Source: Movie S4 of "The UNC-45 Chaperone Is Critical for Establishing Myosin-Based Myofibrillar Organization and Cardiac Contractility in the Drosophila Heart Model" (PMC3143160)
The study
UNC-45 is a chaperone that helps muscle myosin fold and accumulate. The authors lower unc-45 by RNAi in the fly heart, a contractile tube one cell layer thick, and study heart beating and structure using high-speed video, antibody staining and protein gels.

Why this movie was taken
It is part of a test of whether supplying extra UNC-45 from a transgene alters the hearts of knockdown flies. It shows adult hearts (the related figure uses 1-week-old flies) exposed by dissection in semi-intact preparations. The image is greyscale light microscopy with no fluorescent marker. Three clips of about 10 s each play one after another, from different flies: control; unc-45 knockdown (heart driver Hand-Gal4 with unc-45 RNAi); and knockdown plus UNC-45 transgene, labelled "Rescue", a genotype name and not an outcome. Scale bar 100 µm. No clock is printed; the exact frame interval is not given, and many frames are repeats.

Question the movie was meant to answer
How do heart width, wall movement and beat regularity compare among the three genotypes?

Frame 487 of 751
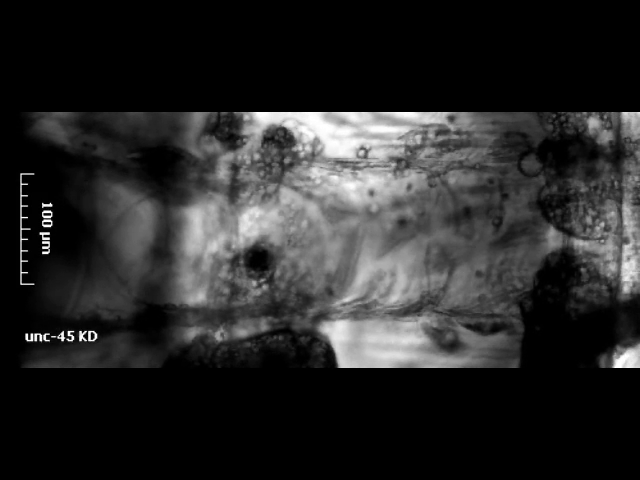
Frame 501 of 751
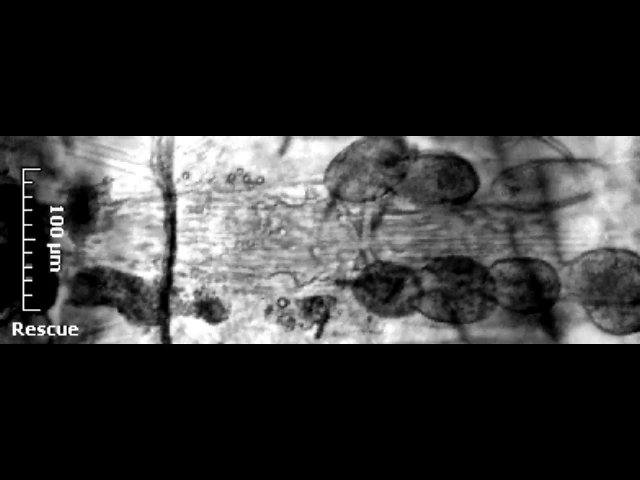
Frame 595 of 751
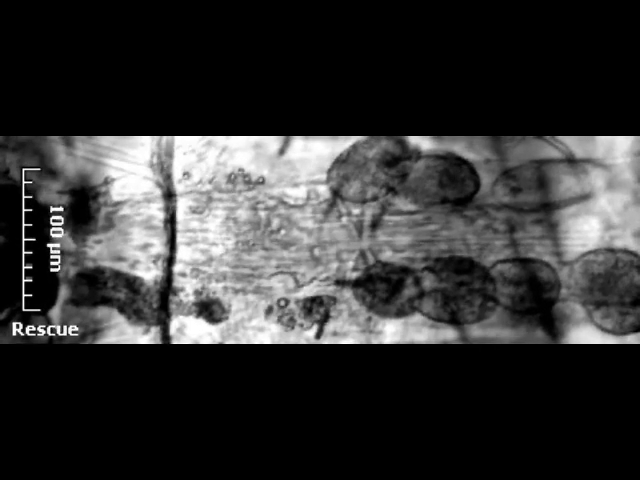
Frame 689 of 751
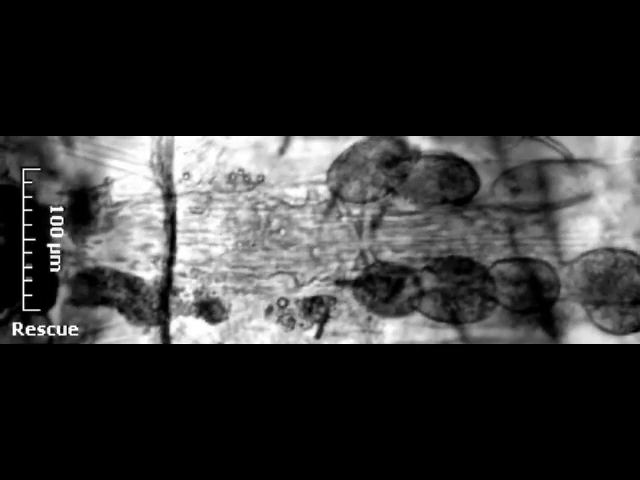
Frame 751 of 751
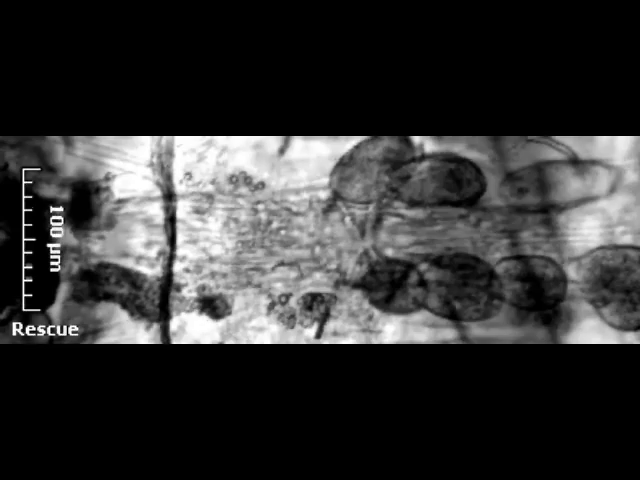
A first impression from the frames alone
Early reversed beats follow the preceding beat at a nearly fixed delay, which suggests an echo. Seen: all four early beats peak 10 or 11 frames (about 0.4 s) after the beat before, although other intervals range from 14 to 20 frames, and the nephrocytes swing in the reverse order. Established: a free-running second pacemaker usually gives variable coupling, while a beat triggered by the previous one, or a returning wave, gives fixed coupling. Inference: the reversed beat may be caused by the forward wave, through after-depolarisation at the band side or re-entry, and not by an independent second pacing site as the notes proposed.

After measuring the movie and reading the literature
Early backward heartbeats in a rescued fly heart
In the one 'Rescue' fly heart filmed, 4 of 16 full beats come early and run from the opposite end of the view, but their near-fixed delay does not show that they are echoes, because 2 further early beats from the usual end, and 1 in another fly, come after about the same delay.

What cannot be tested comes first. There is one rescue heart, a 10 s clip and no voltage, calcium or pacing record, so no cause is shown.

What is seen: most contractions start at the right of the picture and move left; pericardial cells are pulled right, then left. Of 16 full beats, 4 do the opposite. The left contracts first, the right end bulges, the cells swing left and then right, and the right wall follows by 1.5-2.1 frames, against -1.1 to +0.1 in ordinary beats. Several landmarks agree in 4 of 4. Unsigned motion energy alone does not show the order.

All four come early: 8.3-10.0 frames after the previous left contraction, against 13.7-17.0 for ordinary beats. Only every second frame was available, so the constancy is known to about one frame.

Does this mean an echo? It is not shown. In the same clip the usual right-hand site fires early twice, at 10.8 and 9.6 frames, without reversal and without reaching the left. In another fly, after-metamorphosis knockdown, one early beat follows at about 8.5 frames in the ordinary direction. A second pacemaker reset by each wave would also give near-fixed delays. Clustering this tight has a chance of 0.035 to 0.25, depending on the window assumed. The reader is right to doubt a protected clock: the best one, of 9.8 frames, hits 4 beats but is silent at up to 9 other times.

Some measurements cut against my reading. An intermittent site must be assumed, since only 4 of 12 forward beats are followed by a reversed one. The two right-hand beats failed to reach the left at delays when the left could itself start a beat, which hints at one-way block and so keeps re-entry alive. The preceding interval does not predict which beats are followed (p = 0.45), but n is small.

Ranking, by inference: intermittent resettable site 55%; triggered beat 22%; returning wave 8%; others 15%.

No other clip that could be scored shows an early reversed beat. The paper reports that rescue reduces arrhythmia but leaves it above control, and its M-mode plots one double beat; direction and coupling do not appear in the passages read. The nearest paper opened, PMC3003684, already describes reversed contractions and competing drives in larval fly hearts. What is left as new is the measured coupling in one adult heart.

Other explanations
1. Triggered beat at the left (after-depolarisation), about 22%. For: near-fixed delay; single extra beats, never runs. Against: the preceding interval does not separate forward beats that are followed by an early beat (17.0, 19.7, 13.7, 13.9) from those that are not (17.0, 19.9, 16.0, 18.1, 19.0, 13.9; p = 0.45, n = 10, weak power); 3 other early beats share the delay without reversal. No voltage or calcium data.
2. Returning wave (re-entry or reflection), about 8%. For: opposite direction, near-fixed delay, and the 2 right-hand beats that fail to reach the left suggest one-way block. Against: the visible segment (about 280 µm) is crossed in about 0-2 frames, so about 8 frames must be spent in a slow path at or beyond the left edge that is not seen. Not excluded.
3. Protected free-running pacemaker, about 5%. For: with 4 beats, a period of 9.82 frames fits all (largest error 0.5), and 14.2 fits with error 1.2. Against: the first clock is silent at 9 and the second at 8 predicted times when the left was apparently excitable. A few of these fall within 2-3 frames of an arriving forward beat, so the count is an upper estimate. An irregular independent site is not excluded.
4. Mechanical or dissection-related cause (stretch, recoil), about 9%. Not testable here.
5. Sampling or splice artefact for the reversal itself, about 1%.

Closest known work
NEAREST OPENED: PMC3003684 (passages), Drosophila larval heart by optical coherence tomography. It cites occasional reversals, including in semi-dissected larval hearts, and proposes interference between the caudal pacemaker and anterior drive directing retrograde contractions, in a tropomyosin-mutant study. Same: opposite drives in a fly heart with altered contractile protein. Different: larva; no beat-by-beat delay. Left as new: single reversed early beats with measured coupling (8.3-10.0 frames) in one adult unc-45 rescue heart.
PMC13542457 (opened, passages): mosquito hearts alternate direction, and RNAi of matrix genes shifts the balance in infected animals. Different: alternating directional beating is scored, not coupling of single early beats.
PMC5160921 (opened, passages): tunicate tubular heart reverses every one to three minutes. Different: long phases.
PMC2944847, PMC6121077 (abstract only): alternating direction in mosquitoes.
PMC12666964 (abstract only): variable coupling marks human ventricular parasystole; supports the reader's general rule, says nothing about a reset site.
Adult-fly two-pacemaker papers (Dulcis and Levine; Wasserthal) are recalled only; checks did not find them.

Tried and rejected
Dense optical flow saved nothing; replaced by template tracking. Unsigned motion energy is poor for the direction of early beats, because passive tugging makes onsets look simultaneous (right minus left 0.0-0.1), and it did not by itself show left-first order; signed motion and wall landmarks do. A hint that the origin lies in the field near x160 (x80 lags) is not claimed, because x80 lags in ordinary beats too. Local-baseline onsets were contaminated by the previous beat. S4 at full frame rate was refused. A strict clock was fitted and fails by its silent times. Preceding interval does not predict early beats (p = 0.45). The S3 after-metamorphosis doublet was tested as a possible repeat and is not reversed (right leads left in both beats).

